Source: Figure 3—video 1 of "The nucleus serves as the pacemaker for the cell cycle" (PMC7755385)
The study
The authors film cycling Xenopus laevis egg extracts, a cell-free cytoplasm, in wells of a 96-well plate to ask where in the cytoplasm mitosis starts. They compare extracts with different added components (sperm, purified centrosomes, phage DNA).

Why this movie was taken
It is the condition with no sperm, centrosomes or nuclei added. One well is shown, containing 3 µl of extract as a thin layer (about 200 µm) under mineral oil. Red is SiR-tubulin, which is brighter when bound to microtubules (microtubule signal is high in interphase, low in mitosis). Green is taken to be NLS-mCherry, as in the paper's other figures; it accumulates in nuclei if any are present. The paper notes that a greenish circle in the upper right quadrant of the early images is a bubble, not a nucleus. Epifluorescence, 5x objective, stitched images; the study used one frame every 30 s to 2 min. The printed clock runs from 2.3 to 720.0 min. No scale bar is visible.

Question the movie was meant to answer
In extract with nothing added, does the microtubule signal change over time, and if so, when and where in the well?

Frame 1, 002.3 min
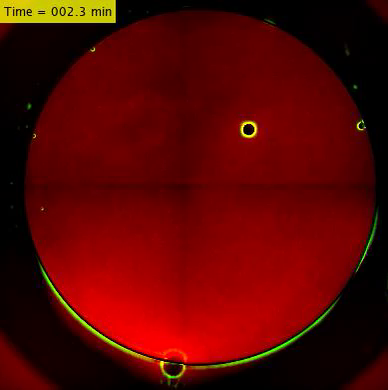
This well holds undiluted frog egg cytoplasm: ribosomes, maternal mRNA, tubulin, membranes and the cell-cycle proteins, without cell boundaries or added nuclei, centrosomes or sperm. In such extracts, other work shows that newly made cyclin B binds and activates Cdk1. Feedback through Cdc25 and Wee1 makes mitotic entry abrupt, and APC/C then destroys cyclin so that interphase returns. Cdk1 activity changes microtubule regulators, making microtubules short-lived and reducing polymer in mitosis; SiR-tubulin therefore serves as an indirect cell-cycle readout. Because active Cdk1 can trigger neighbouring cytoplasm as it diffuses, mitosis can spread as a wave from wherever it starts first. The test here is whether this oscillator still runs, and from where, without nuclei or centrosomes to act as pacemakers.

At 2.3 min the tubulin signal is diffuse, without resolvable asters or a sharp front, and NLS-mCherry marks no nuclei; its rings and rim arcs are bubbles and the extract's edge. SiR-tubulin is brightest near one stretch of the edge and fades across the well. That could reflect more polymer there, but uneven layer thickness or illumination would look the same, and the dark cross follows the stitching seams. One frame cannot establish the cycle phase; the extract has probably only recently begun its first interphase, with microtubules still assembling as it warms.

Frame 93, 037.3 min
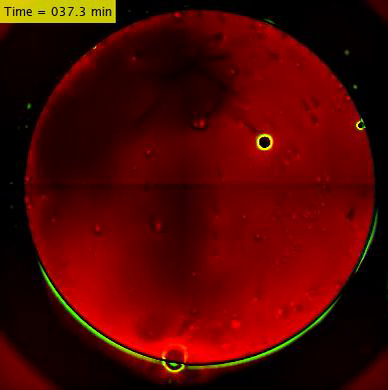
The cytoplasm has now gone from building microtubules to entering what is probably its first mitosis, with no nuclei to pace it. After a small rise and dip in the first 10 min, perhaps while the extract warms and settles, SiR-tubulin climbs by about 30% across the well until about 29 min, supporting the early-interphase reading. From about 35 min it falls sharply in two places: a broad zone along one flank of the well, and a separate patch in the opposite half, much wider and darker than the stitching seam there. Cdk1 has probably switched on in these zones, while the cytoplasm between them and most of the far side still holds interphase polymer. Mitosis is therefore regional rather than simultaneous, though the exact starting points are not resolved.

During the rise, branched dark clefts and small bright foci with dark surrounds appear, and the free bubble drifts. The uniform network is probably breaking symmetry. In other nucleus-free interphase extracts, microtubule-depleted zones open around bright foci, and those foci need Aurora kinase B and MKLP2 rather than dynein (PMC12516129). NLS-mCherry still marks no nuclei.

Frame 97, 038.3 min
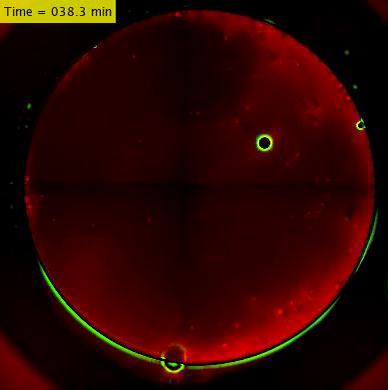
Most of the cytoplasm has now lost its interphase microtubules within a single minute, most simply because Cdk1 has switched on almost everywhere. SiR-tubulin has collapsed through the centre and much of the far side, while the background outside the extract is unchanged, so this is not a dimmer exposure. Polymer persists mainly in two stretches of the periphery, on the side opposite the first flank to darken. The formerly bright edge nearer that flank has largely dimmed, so lasting edge brightness alone does not explain the pattern.

At 3 µl and about 200 µm deep, the layer should be roughly 4 mm across, so the loss covers more than a millimetre in a minute. Diffusion-coupled Cdk1 waves in other extracts travel at only tens of micrometres per minute. Neighbouring regions are therefore probably crossing threshold nearly together on their own clocks; the earlier "regional" description reflects only a short lag. The clefts and foci mostly fade too, consistent with their belonging to the microtubule network.

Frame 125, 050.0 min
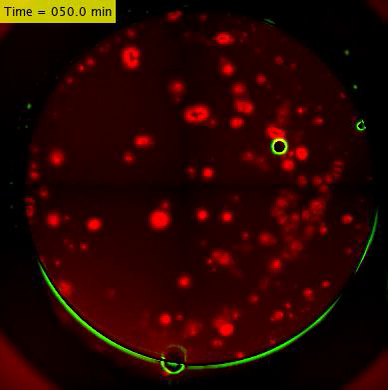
The extract has finished mitosis and begun a second interphase without nuclei, so the oscillator has completed a turn. The last peripheral polymer disappears by about 42 min, and SiR-tubulin stays low across the well until about 47 min. Discrete foci then light up and expand into microtubule-rich discs by 50 min, probably because APC/C has destroyed cyclin B and Cdk1 activity has fallen.

Regrowth is local rather than diffuse. Disc radii increase by tens of micrometres per minute, using the estimated layer width, similar to interphase asters in other extracts. With no centrosomes added, microtubules probably nucleate on material such as membranes or aggregates; several of the largest discs, some hollow, arise where faint foci persisted through mitosis. That qualifies my earlier view that the foci belonged simply to the network.

Early large discs lie mostly away from the edge that dimmed last, suggesting that mitotic exit roughly follows entry order. NLS-mCherry still marks no nuclei.

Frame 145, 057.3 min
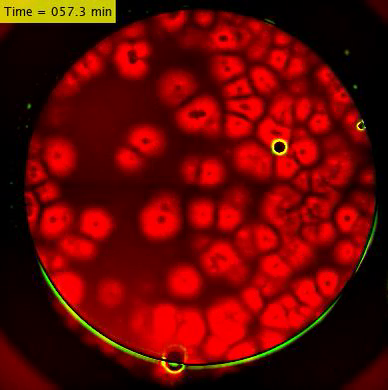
The second interphase is now partitioning the cytoplasm into cell-sized microtubule territories, although no centrosome or nucleus was added to organise them. Each aster expands steadily, its radius growing by roughly 15–20 µm/min on the estimated layer width, and new small asters appear among the early ones. Where neighbours meet, narrow SiR-tubulin-poor borders form and often straighten, whereas isolated asters stay round. Between centrosomal asters in other extracts, such borders arise where antiparallel microtubule overlaps recruit proteins that limit further growth. That may also happen here, but it is a guess: SiR-tubulin does not show microtubule direction, and small centrosome-free asters in other extracts mostly point their plus ends inward (PMC12516129). Some adjacent discs blur together.

Many asters also develop a small dark centre. Dynein may be gathering membranes there and excluding tubulin; in other extracts it helps carry endoplasmic reticulum into such compartments (PMC12516129), but SiR-tubulin alone cannot show this.

One broad region between asters remains dim while neighbouring discs advance into it. It probably lacks nucleating material rather than remaining mitotic, so low SiR-tubulin here does not by itself mean high Cdk1. NLS-mCherry still marks no nuclei.

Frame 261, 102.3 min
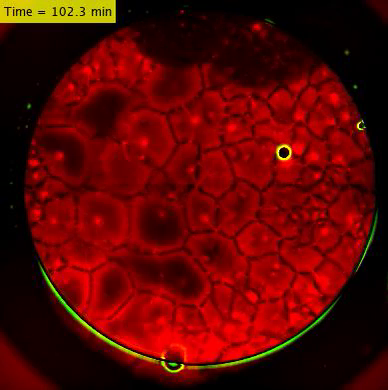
The second interphase has tiled the whole cytoplasm with cell-like territories, and a second mitosis is now starting from several places. Asters advance into the dim region and fill it by about 87 min, supporting a shortage of nucleators rather than lingering mitosis. SiR-tubulin dims within asters as they spread, probably because a finite tubulin pool is shared more widely. Many dark centres give way to bright foci, perhaps compacted membranes and microtubules.

By 95 min, polymer is lost at one stretch of edge; this patch then broadens and pushes inward at roughly 40 µm/min, compatible with a Cdk1 wave. By 102 min, separate large territories have also hollowed out, keeping polymer at their rims. Cdk1 has probably switched on inside them first, although some dark zones sit beside the foci, so the foci need not be pacemakers. Most small territories remain in interphase. NLS-mCherry still marks no nuclei.

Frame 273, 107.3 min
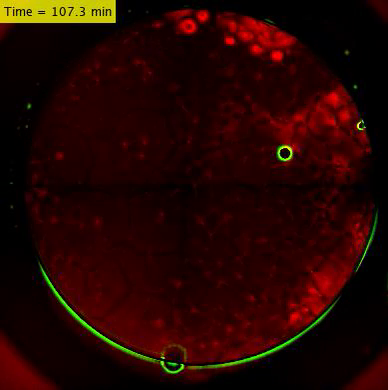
The second mitosis now sweeps most of the cytoplasm, while the region that entered first is already starting a third interphase. Hollowed territories lose their remaining rims and merge, and many neighbours darken from the inside out. By 105 min SiR-tubulin is low through the centre and the flank with the largest territories; by 107 min polymer survives mainly among smaller territories along the opposite periphery. Cdk1 is probably crossing threshold at many sites. The loss spans millimetres in a few minutes, too fast for a single 40 µm/min front from the edge patch, and it passes territory borders, so these do not insulate the oscillator.

At the edge patch, foci brighten by 103 min and grow into discs, one with a dark centre, about 8 min after polymer was lost there. APC/C has probably destroyed cyclin B locally. Exit therefore begins where entry began, supporting the earlier inference and placing three cycle states in one well. Faint foci persist elsewhere, perhaps as seeds for regrowth. NLS-mCherry still marks no nuclei.

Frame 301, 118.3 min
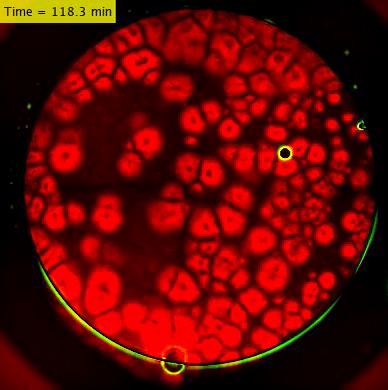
The extract has left its second mitosis and is rebuilding microtubules for a third interphase, so the nucleus-free oscillator completes another turn, roughly 65 min after the last. The final peripheral polymer disappears by 108–110 min. Foci then brighten at scattered sites by 113 min and swell into asters, probably as APC/C destroys cyclin B and Cdk1 activity falls. The side that lost polymer last still holds only tiny foci at 113–115 min, so exit again broadly follows entry. Low polymer lasts about 7–8 min in both early and late regions, so the late side seems delayed rather than held longer in mitosis.

Several large isolated asters grow where faint foci survived mitosis, strengthening the case that these foci are persistent seeds. Radii of isolated asters increase by roughly 20 µm/min, and dark borders form where neighbours meet. The late side again has many closely spaced small asters, while wide gaps remain in the early-entering flank, probably for lack of nucleators. The oldest territories, at the edge patch, are already dimming. NLS-mCherry still marks no nuclei.

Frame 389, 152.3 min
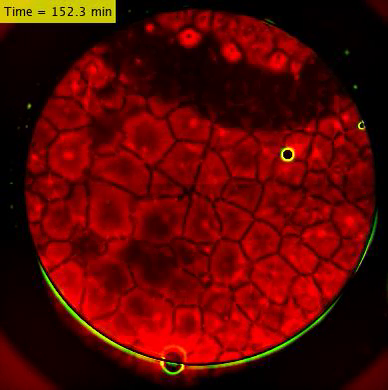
The third interphase tiles the cytoplasm, and the fourth now begins behind a travelling mitotic wave. Asters spread into the last gaps by about 135 min, with dark borders narrowing and many dark centres fading or giving way to bright foci.

By 135 min the same edge region that led the second mitosis loses its polymer again, about 40 min after its previous loss, so it cycles faster than the bulk and acts as a pacemaker without nuclei. The loss expands along the edge and inward at a steady 50–60 µm/min on the estimated layer width, crossing territory borders. This fits Cdk1 triggering neighbouring cytoplasm, and more clearly than the near-simultaneous earlier mitoses. Foci reappear at the edge by 142 min and grow into asters, turning the mitotic zone into a band moving inward, probably trailed by cyclin B destruction.

By 152 min separate territories in the opposite half dim from within, perhaps independent entry sites. Why the edge leads is unresolved.

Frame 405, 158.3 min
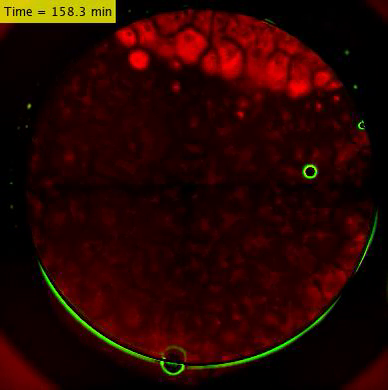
The third mitosis takes over almost all the cytoplasm, while the pacemaker edge keeps building its next interphase. The inward front speeds up to well over 100 µm/min as the dark patch in the opposite half expands to meet it. By 155 min central territories dim in place, keeping polymer briefly beside their borders. Much of this cytoplasm was probably near the Cdk1 threshold already, so the edge wave overtakes only part of the well before local clocks fire.

The last polymer fades along the far periphery by about 158 min, some 23 min after the edge led, against roughly 15 min last cycle. The pacemaker's lead is growing: the centre repeats after about 50 min, the edge after about 40.

Behind the wave, asters enlarge and tile, and new foci appear just ahead of them, so mitotic exit probably also advances inward. The bubble shifts only after nearby polymer disappears; perhaps the microtubule network had held it. NLS-mCherry still marks no nuclei.

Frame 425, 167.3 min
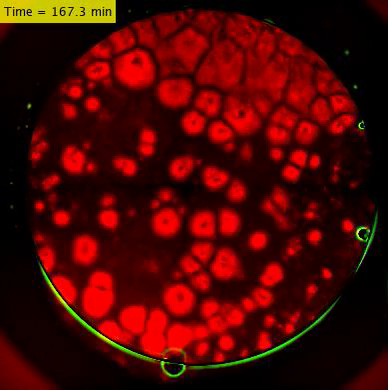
The extract has left its third mitosis and is rebuilding interphase microtubules, probably because APC/C has destroyed enough cyclin B to lower Cdk1 activity. This exit is not only an inward sweep from the pacemaker edge, as I suggested. New asters do join the edge territories row by row, but by 160–162 min foci also light up in the opposite half, while cytoplasm between stays dark. That half had its own dark patch before the fronts met, so exit again broadly follows entry. The far periphery that lost polymer last still holds mostly tiny foci.

Isolated asters grow by roughly 20 µm/min in radius, as last cycle; many develop dark centres, and close neighbours flatten against narrow borders. The pacemaker territories are already tiled and dimmer, keeping that edge ahead.

By 160 min the bubble travels nearly a millimetre to the rim while polymer is low, consistent with the network having restrained it. NLS-mCherry still marks no nuclei.

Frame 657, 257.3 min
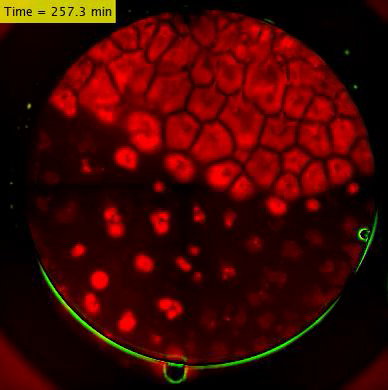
The extract completes its fourth and fifth nucleus-free mitoses, with the pacemaker edge organising a progressively larger share of the well. Polymer is lost first at the same stretch of rim at about 172 and 212 min, still roughly 40 min apart. Each loss forms an inward-moving band, with intact territories ahead and new asters in rows behind, and reaches about mid-well at roughly 55–70 µm/min on the estimated layer width. That fits a relay of Cdk1 activation; mitotic waves in other extracts run at about 60 µm/min (PMC11237086).

A second source competes with the edge. A few neighbouring territories in the far half lose polymer on their own at 197 min and again, at nearly the same place, at 243 min; each patch spreads, meets the edge front and clears most of that half within about 5 min. That region also darkened early at 152 min, so it repeats every 45 min or so: a slower local pacemaker in cytoplasm already near threshold.

By 257 min the leading edge is starting to lose polymer again while the far periphery holds only faint foci, so its lead approaches a full cycle. Several asters reappear at nearly the same positions at 167, 212 and 257 min, strong support for nucleating seeds that survive mitosis. Exit remains mixed: a tiled front advances from the edge, while isolated asters arise beyond it. NLS-mCherry still marks no nuclei.

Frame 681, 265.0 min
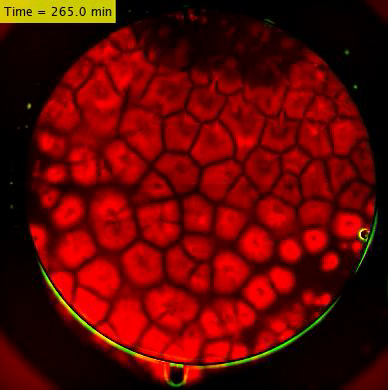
The late half of the well completes its exit from mitosis while the pacemaker edge enters the sixth, so two successive mitoses briefly coexist. Asters already present at 257 min grow by roughly 20 µm/min in radius and slow as they meet. By 265 min most are polygonal territories with dark borders. New foci light up progressively toward one arc of the far periphery, which still holds small, separate asters at 265 min; APC/C has probably lowered Cdk1 there last.

Nucleator spacing appears to set territory size: isolated asters claim large areas, while clustered foci end up as small wedges or lobed discs with thin internal clefts.

The starting point has moved along the edge. Polymer now disappears first roughly 0.8 mm around the rim from the site that led the previous three cycles, which follows only a few minutes later. That old site's interval has stretched from about 40 to 48 min, while its neighbour, at about 42 min, has overtaken it; the pacemaker is thus a stretch of competing edge cytoplasm rather than one fixed point. The polymer-poor patch widens to about 2 mm along the rim and advances inward, in line with earlier waves. Its ragged front cuts through territories, leaving patchy remnants, so Cdk1 spread again ignores borders. A few specks at the rim may herald regrowth, but no asters have formed there. NLS-mCherry still marks no nuclei.

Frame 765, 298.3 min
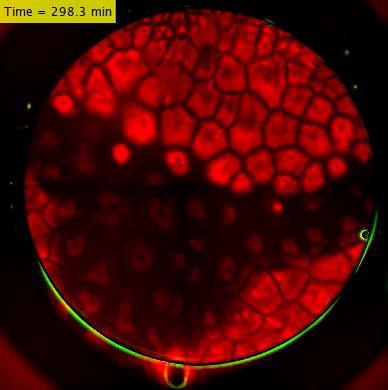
The sixth nucleus-free mitosis crosses most of the well as a travelling band, with interphase ahead and a new interphase tiling behind. SiR-tubulin is lost from the pacemaker edge inward at about 70 µm/min on the estimated layer width until 293 min, fitting a Cdk1 relay. The wave passes mid-well before a separate patch darkens in the far half at about 292 min, where the fourth and fifth mitoses also had a second source; the two merge and clear most of that half within 5 min, probably because its own clocks are near threshold. The edge wave now gets further before this slower source fires.

Foci light up at the edge by 272 min and then row by row inward, keeping pace with the entry front. At most places the first foci return about 8–10 min after polymer is lost, much as in the second mitosis, so mitosis itself is not clearly lengthening.

Faint remnants, some ring-shaped, mark former territory centres throughout mitosis, and several new asters arise on them, direct support for persistent seeds. By 298 min polymer survives mainly along the far arc that rebuilt last and a small flank strip. NLS-mCherry still marks no nuclei.

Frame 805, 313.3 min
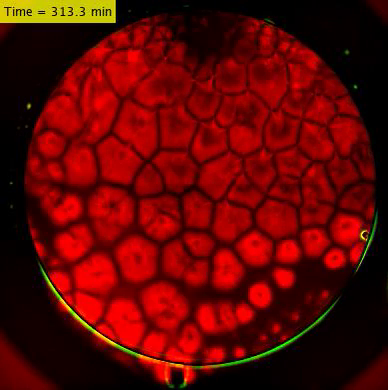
The sixth mitosis ends along the far arc just as the pacemaker edge enters the seventh. The arc and small flank strip lose their last polymer by about 303–307 min and rebuild last: by 313 min the arc holds mostly tiny foci, and a gap remains beside the strip. Exit again follows entry, probably because APC/C destroys cyclin B in the same order Cdk1 switched on. It still mixes an inward row-by-row advance with asters arising independently beyond it.

Seeds now explain some lobed territories. One ring-shaped remnant regrows as a single, round, dark-centred aster, whereas another lights up as several foci at 302–303 min, which expand into a lobed disc split by internal clefts. Fragmented seeds probably make sibling asters that block one another. Isolated asters gain roughly 20 µm/min in radius, slowing as they meet.

The edge clearly loses polymer again by 313 min, about 52 min after its last loss rather than roughly 45, so the pacemaker is slowing, perhaps through declining energy or cyclin synthesis. NLS-mCherry still marks no nuclei.

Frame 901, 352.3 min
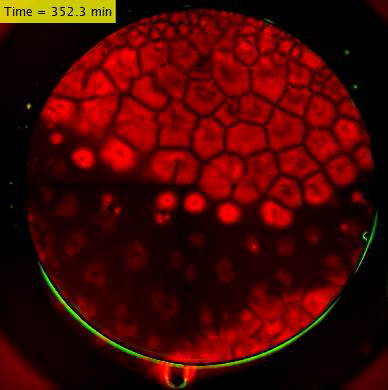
The seventh nucleus-free mitosis now occupies most of the far half of the well, while the pacemaker half has already returned to interphase. By 320 min the last small asters on the far arc have tiled, closing the previous exit. SiR-tubulin loss then moves from the edge to mid-well at a steady 70–75 µm/min or so on the estimated layer width, and new foci and asters follow row by row at a similar pace, the first foci about 8–10 min behind. Mitosis thus keeps its earlier duration although the whole cycle is longer, and the slower cycle has not slowed the Cdk1 relay. A separate patch opens at the usual far-half site by 345 min but almost at once merges with the front, leaving polymer along the far arc.

Faint, often ring-shaped remnants now sit almost exactly where asters were centred at 313 min, so seeds stay put through mitosis. Some relight as clustered foci, and one disc grows around a straight cleft, consistent with sibling asters blocking each other.

The edge remains in interphase at 352 min, 39 min after losing polymer, as expected if its period stays above 50 min. NLS-mCherry still marks no nuclei.

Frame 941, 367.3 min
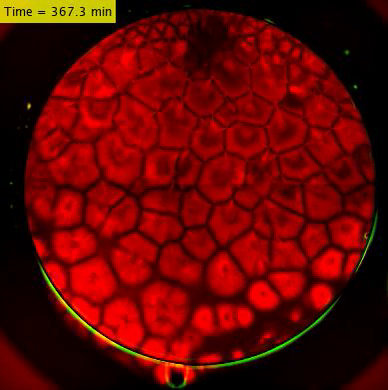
The far half leaves its seventh nucleus-free mitosis while the pacemaker edge enters the eighth. The far arc loses its last polymer by about 358 min. Exit, probably driven by APC/C, then closes in on that arc from two sides: tiling advances row by row from mid-well, and independent asters light up on the opposite flank from about 355 min. The arc still holds only small foci at 367 min, about 10 min after clearing.

Faint remnants again relight in place, often as clusters. Two touching foci expand into a figure-eight disc, and one broad ring gives several foci that grow into a single lobed territory. Their internal clefts are much thinner than its outer borders and partly fade, so sibling asters seem to block each other only weakly.

By 367 min a patch about 0.5 mm wide at the pacemaker edge has lost polymer, roughly 53 min after its last loss. The interval is therefore about the same as the previous one rather than lengthening further. NLS-mCherry still marks no nuclei.

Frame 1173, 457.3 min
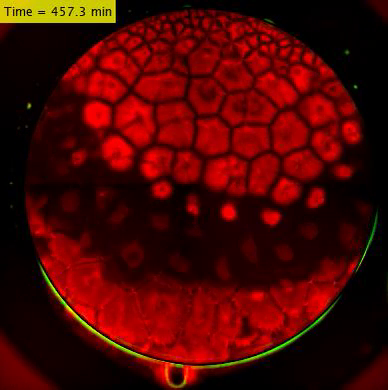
The pacemaker edge now paces nearly the whole well, through a complete eighth nucleus-free mitosis and most of a ninth. Each SiR-tubulin loss travels inward at roughly 80–90 µm/min on the estimated layer width, somewhat faster than before, reaching about two-thirds to three-quarters of the way across by 397 and again by 457 min. The far-half source no longer opens a broad patch of its own: at 397 min only one territory hollows there, just ahead of the front, and around 445 min one small territory empties early on the other flank. The Cdk1 wave now probably triggers those local clocks before they fire, and the far half no longer clears much faster than the near half.

Exit is more orderly too: asters form row by row behind the band, the first foci about 8–10 min after polymer loss, still over faint, often ring-shaped remnants. Only a few independent asters light up ahead, at 412 min. The far half has tiled by 427 min, when the edge is already about 1 mm into its ninth mitosis. That loss begins at about 424 min, some 58 min after the last, so the pacemaker keeps slowing.

Before it, from about 405 min, several large territories near the edge grow dark centres, and loss then starts among large territories beside the belt of tiny ones along the rim. Dense nucleators alone therefore do not explain the lead. NLS-mCherry still marks no nuclei.

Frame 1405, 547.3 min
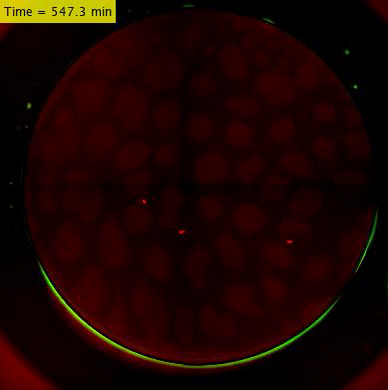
The extract's microtubule cycle has stopped, after more than seven hours without nuclei. The collapse begins at about 462–465 min, just before the ninth mitosis clears the far arc at about 468 min. Part of one flank never rebuilds polymer after that mitosis; SiR-tubulin then falls beside it and along the pacemaker rim, and by 487 min also from the opposite half, leaving a central island that is gone by about 497 min. The boundary moves inward at some 60 µm/min on the estimated layer width, so speed alone would fit a Cdk1 wave. Timing and pattern do not: polymer goes only about 30 min after its last loss on that flank and about 45 min after at the pacemaker rim, against 58 min before. The loss closes in from several sides and removes young asters before they tile.

Territory borders, previously tubulin-poor, become bright strands that contract into a few clumps. Aster centres at such borders resist depolymerisation in other extracts and coalesce into foci when the surrounding network is dissolved (PMC12516129), which resembles this.

The interphase network has not returned by 547 min, although earlier regions regained foci within about 10 min. Round remnants persist without nucleating asters. Energy depletion or apoptosis, which spreads as trigger waves in other egg extracts (PMC11237086), is likely; mitotic arrest remains possible, and SiR-tubulin cannot distinguish them. NLS-mCherry still marks no nuclei.

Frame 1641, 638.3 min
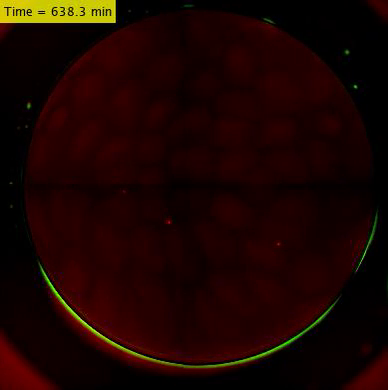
The cytoplasm is now inert and slowly losing its remaining organisation: no asters or waves of SiR-tubulin appear in these 91 min, well over one former cycle. With more than two hours passed since the network vanished, a merely prolonged mitosis looks less likely than permanent failure. Energy depletion, apoptosis and stable mitotic arrest still cannot be separated.

The round remnants gradually blur, merge and fade, most completely in the half containing the clumps, and by about 625–638 min those along one flank are drawn out into curved streaks. Free tubulin should diffuse across bodies of this size within minutes, so their signal was probably held in slowly dispersing material such as membranes or gelled cytoplasm, not in a soluble pool. The three contracted clumps shrink and dim, one almost to nothing, perhaps by losing polymer; the signal of the well as a whole stays almost constant, so dye bleaching is a weaker explanation. They drift in broadly the same direction, at only 1–3 µm/min on the estimated layer width, as do nearby remnants. With the streaking, this suggests slow bulk flow rather than active contraction. NLS-mCherry still marks no nuclei.

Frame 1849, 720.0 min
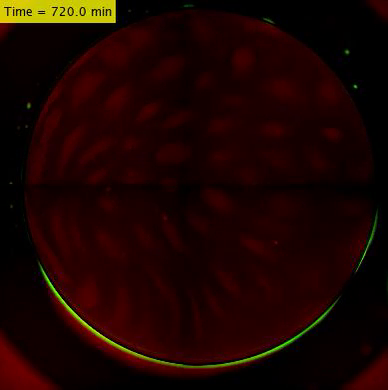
The cytoplasm stays arrested but is not static: its residual material condenses and becomes more widely streaked, without any return of the cell cycle. The blurred remnants lose contrast until about 640–650 min; from about 660 min they regain it and narrow into ovals and curved bands, the half where they had faded most following only after about 675 min. This corrects my earlier view that they were simply dispersing. The change takes tens of minutes, with no foci, growing asters or travelling front, so renewed interphase is unlikely. Membranes, aggregates or gelled cytoplasm that bind tubulin or dye are probably compacting or settling, while uneven flow shears them. One clump drifts at about 2 µm/min on the estimated layer width, the other two more slowly, and all dim further.

NLS-mCherry still marks no nuclei at 720 min. This one well therefore shows about nine mitoses without added nuclei or centrosomes, increasingly led by waves from one edge, before failure of unresolved cause.

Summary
This nucleus-free cytoplasm runs its own mitotic oscillator while building and dismantling microtubule territories. Known extract biology suggests that cyclin B–Cdk1 drives each SiR-tubulin loss and that APC/C-dependent cyclin destruction permits regrowth, although neither was measured.

The first mitosis clears the well between about 35 and 42 min, nearly together over large areas. By 50 min asters regrow from local seeds, and they tile the cytoplasm into cell-like territories. A second mitosis starts at one edge by 95 min and soon arises elsewhere. That edge leads again at about 135, 172, 212, 257, 313, 367 and 424 min, through waves moving at about 55–90 µm/min on an estimated scale. After one long early cycle its period is about 40 min, lengthening to about 52–58 min. Foci return about 8–10 min after each local loss throughout, so interphase, not mitosis, takes up the extra time.

The network collapses between about 462 and 500 min and does not return by 720 min, after nine mitoses.

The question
Yes: microtubule signal changes repeatedly with nothing added. It falls nine times between roughly 35 and 468 min, recovering over most of the well each time. The first loss is regional but nearly synchronous. From 95 min one edge leads, and territories elsewhere also enter independently (102.3 min). A slower source recurs at one place in the far half at about 152, 197, 243, 292 and 345 min, each time firing before or just as the edge wave arrives. From 257 min the first loss shifts about 0.8 mm along the edge. By 397–457 min the edge wave crosses most of the well, and the far half, once cleared almost at once, is swept at about the wave's own speed. The movie answers clearly that signal cycles and where it changes, but not why the edge leads. It is one well, and SiR-tubulin reports Cdk1 indirectly.

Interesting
1. Asters return at nearly the same sites, on faint, often ring-shaped remnants (352.3 min). Membranes or aggregates may carry nucleators through mitosis. I am confident of the positional memory but unsure of the material. Membrane dyes, γ-tubulin labelling and clearing spins could test this.

2. One edge gains a growing lead without nuclei and gradually overrides a slower second source. In thin tubes of other extract without nuclei, no travelling mitotic waves were seen (PMC7314552), so nuclei are not always needed, and layer shape, the edge or the longer recording may matter. Dense nucleators, temperature, or oil or plastic contact could speed the edge locally, though the last wave starts beside the densest belt of asters rather than clearly within it. Rotating the plate, imposing a temperature gradient, changing the surface and imaging a Cdk1 FRET sensor with and without nocodazole would separate these.

3. Cycling ends in a collapse closing in from several sides, earlier than the next mitosis was due, with tubulin-poor borders becoming bright strands. Its difference from earlier mitoses is fairly clear, but apoptosis, energy loss and mitotic arrest all remain possible. A caspase reporter and inhibitor, ATP measurement or fresh energy mix, and cyclin B and Cdk1 assays could distinguish them.

